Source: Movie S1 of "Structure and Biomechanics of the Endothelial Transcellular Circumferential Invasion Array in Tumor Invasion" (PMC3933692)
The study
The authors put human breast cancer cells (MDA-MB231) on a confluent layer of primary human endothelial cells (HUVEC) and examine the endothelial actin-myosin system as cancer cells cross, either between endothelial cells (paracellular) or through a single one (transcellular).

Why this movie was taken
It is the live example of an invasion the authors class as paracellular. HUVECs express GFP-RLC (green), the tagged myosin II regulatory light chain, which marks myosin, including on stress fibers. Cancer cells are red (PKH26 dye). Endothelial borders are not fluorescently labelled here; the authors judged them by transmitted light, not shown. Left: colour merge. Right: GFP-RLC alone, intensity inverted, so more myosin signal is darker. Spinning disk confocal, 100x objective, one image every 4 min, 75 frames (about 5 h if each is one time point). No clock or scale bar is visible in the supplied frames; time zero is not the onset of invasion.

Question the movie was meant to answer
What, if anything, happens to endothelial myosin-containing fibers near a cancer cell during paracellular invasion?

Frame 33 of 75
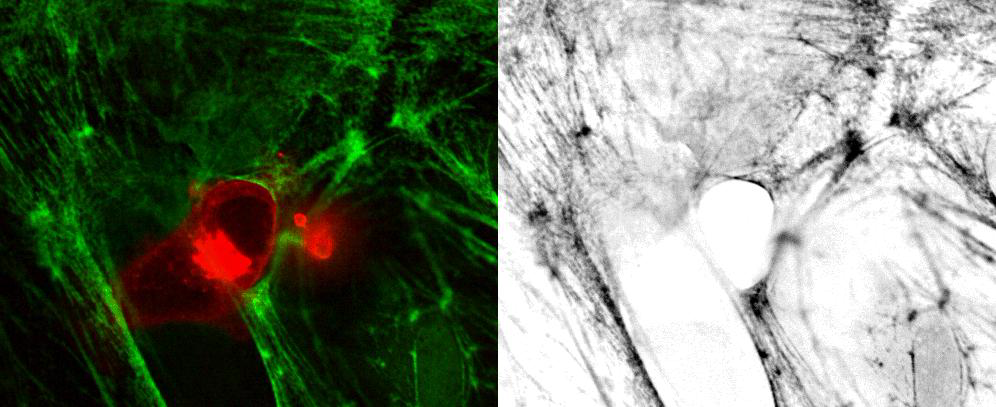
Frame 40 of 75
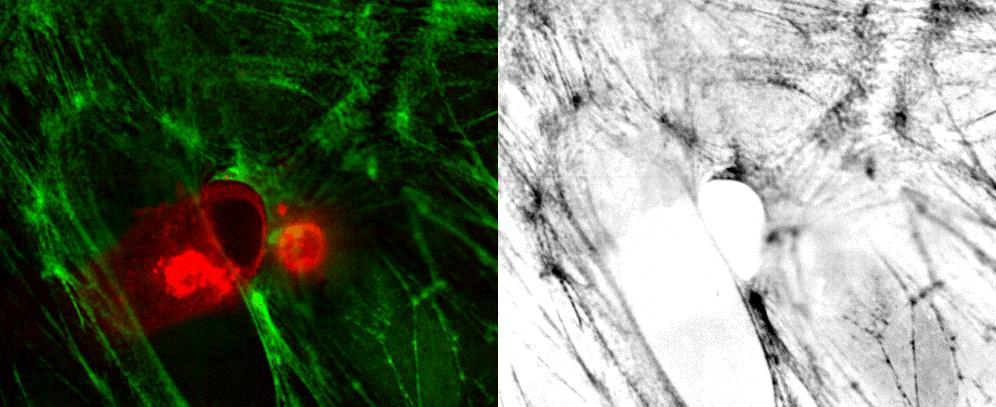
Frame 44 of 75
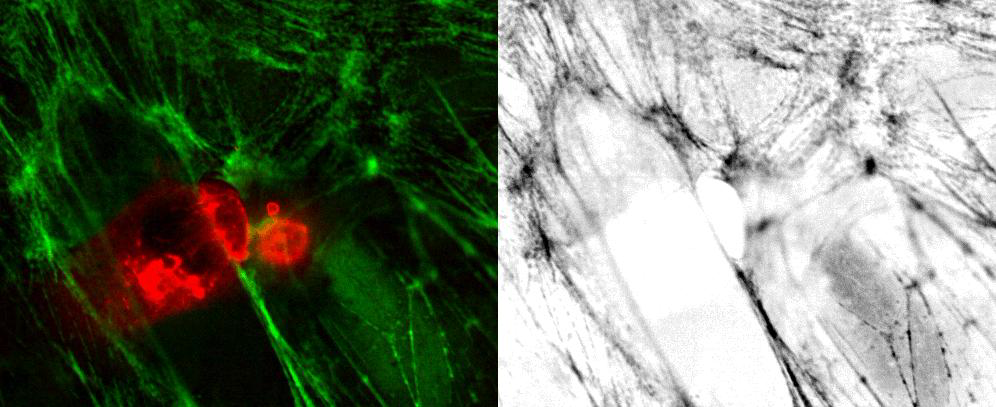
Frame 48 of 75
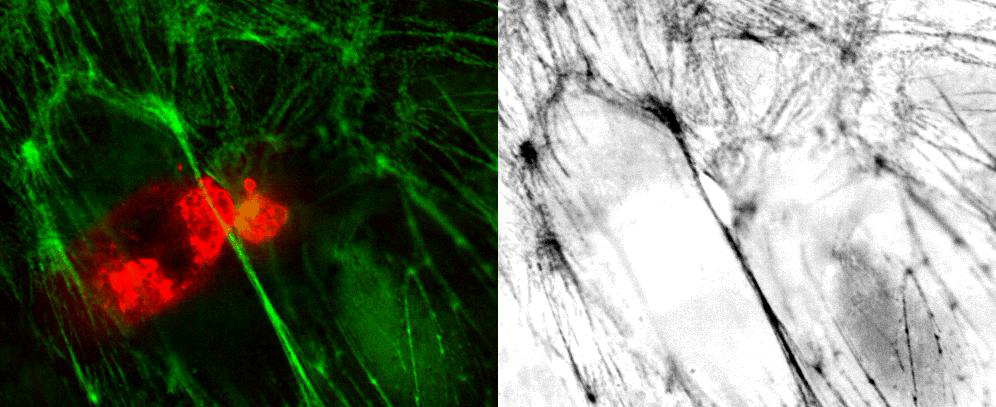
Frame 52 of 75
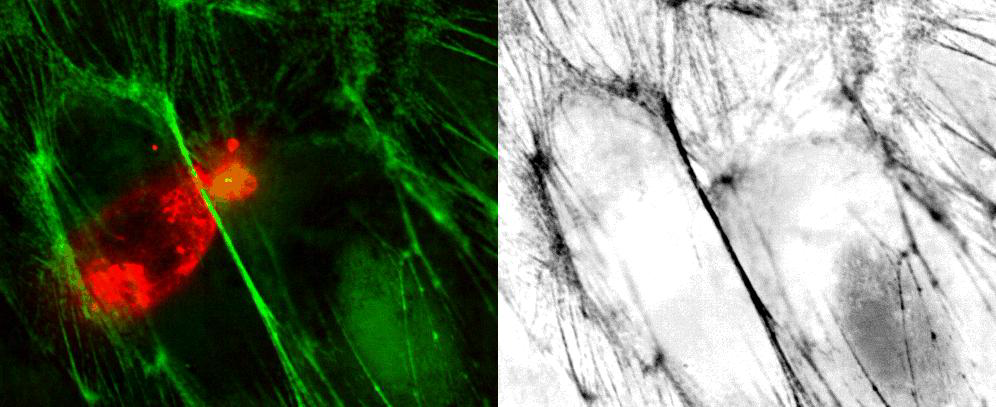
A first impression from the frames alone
A dyed crease in the cancer cell stays on the strand line while the strand lacks myosin. Seen: a thin dyed line follows the strand across the cancer cell at frames 40-41 and remains faintly visible at frame 43, when GFP-RLC there is almost gone. Inference: the cell still appears indented along that line, so something may still constrain it when myosin is low. Actin, membrane or junction material could hold the line, which would argue against a complete break and help separate the readings the notes left open.

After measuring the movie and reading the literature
A crease marks a faded fiber over cells
In one cancer cell crossing an endothelial layer, a dyed crease stays on the path of an endothelial fiber for about three frames while that fiber's myosin signal fades to almost nothing, and the signal then returns along the same path.

First, what could not be tested. No F-actin, DNA dye, junction label or z-stack exists for this event, so neither what spans the gap in myosin nor whether the fiber presses on the cell can be decided. Everything below concerns one paracellular event.

The crease is real but shorter than described. With the strand fitted on GFP alone, a cancer cell dye ridge sits on it at frames 41, 42 and 43, offset 0, 0 and 2 pixels, about 60 grey levels above its brighter flank, while shifted lines show none. At 38-39 the line is only the rim of a dark void, and from 44 bright vesicles blur it.

The strand's myosin fades without wholly vanishing. GFP falls to 3.3 and 2.4 levels at frames 42-43 and returns on the same path, reaching 127 by frame 48. It is detected at 82% and 78% of positions in those frames, with longest gaps of 6 and 8 positions in 50. The panel is clipped, so these gaps mean below display, not zero. Where GFP is missing, the dye ridge is still there at every position (+61 and +69). That supports the first reader's central idea locally, and corrects 'lacks myosin' as a general statement. Bleed-through does not explain the ridge.

The paper already offers the main explanation: this bundle moved to a different focal plane, stayed linear and came back. I agree that the fiber most likely persisted. A brief local break cannot be excluded, though GFP is back along the whole line one frame later.

A dark, dye-excluding region lies to the right of the strand at frame 40 and to the left by 45. At 42 it is on both sides at thresholds 35 and 42, but nearly or entirely one-sided at 50 and 60, and its area is not conserved. It may be the nucleus moving under the fiber; that is inference.

Movie S2, a transcellular event, gives weak support. A ridge follows the bisecting fiber in 4 of 5 frames before it is gone and in 0 of 4 after, consistent with the break the authors report. But frame 15 fails, and a control line 22 pixels away scores about as high or higher before the break, so the test is not specific. S3 and S4 cannot test it.

The chief rival is an overlap edge at the endothelial lip, which one focal plane cannot exclude. Tumor and T cell nuclei squeezing across endothelium are known, and persistence of this fiber is in the source. What is left as new is small: a dye trace that marks the fiber's line while its myosin is nearly invisible. All source figures were opened; none plots it.

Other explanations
1. Overlap edge, about 25%: the line is the lip where cancer cell parts above and below the endothelial sheet overlap, with no indentation. For: at 38-40 the line is the left rim of the dark void. Against: two-sided ridge registered to GFP at 41-43. Not excluded without z-stacks.
2. Rim of a moving dark organelle that coincides with the strand, about 7%. Against: 0-2 px registration in 3 of 3 frames.
3. True local break with the crease persisting, about 7%, raised from the first draft. For: GFP gap of 8 of 50 positions at frame 43. Against: GFP is back at all positions at frame 44 on the same line, 4 min later; no recoil seen.
4. Bleed-through or compression of the ridge, under 3%.
Cause of fading: defocus or myosin dilution, not separable. Merge-green width of 6.0-6.3 px at 42-43 against 4.5-5.5 at other frames hints at slight defocus.

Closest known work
Nearest: PMC3933692, the source (opened). Same: this fiber displaced, linear and returning; in S2, a bisecting fiber denuded of myosin before breaking. Left as new: the dye ridge on the fiber line at the GFP minimum, including where GFP is below display, and the quantified minimum.
PMC8157058 (opened, passages): tumor cells squeeze nuclei across endothelium after subendothelial protrusion. Differs: no endothelial fiber followed on the crossing cell.
PMC3777879 (opened, passages): T cell myosin IIA helps push the nucleus through. Differs: cell type, no endothelial fiber.
PMC6250837, PMC12867410, PMC6497229: abstracts only, not opened. A recalled leukocyte paper on nuclear lobes and endothelial actin was not found, so it is unchecked.

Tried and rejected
'Strand lacks myosin' as complete loss: rejected, though partial gaps are real at display level. 'Unbroken' from my first draft: withdrawn, continuity is only 78-82% at 42-43. Ridge as bleed-through: rejected. Crease at 40-45: narrowed to 41-43. S2 as a strong control: downgraded, since frame 15 fails and the +22 px control line scores as high or higher. My first S2 fit also gave -9 at frame 16; the refit gave +33, so S2 is fit-dependent. Clean nuclear passage: downgraded, threshold-dependent. S3 and S4 as repeats: unsuitable geometry.

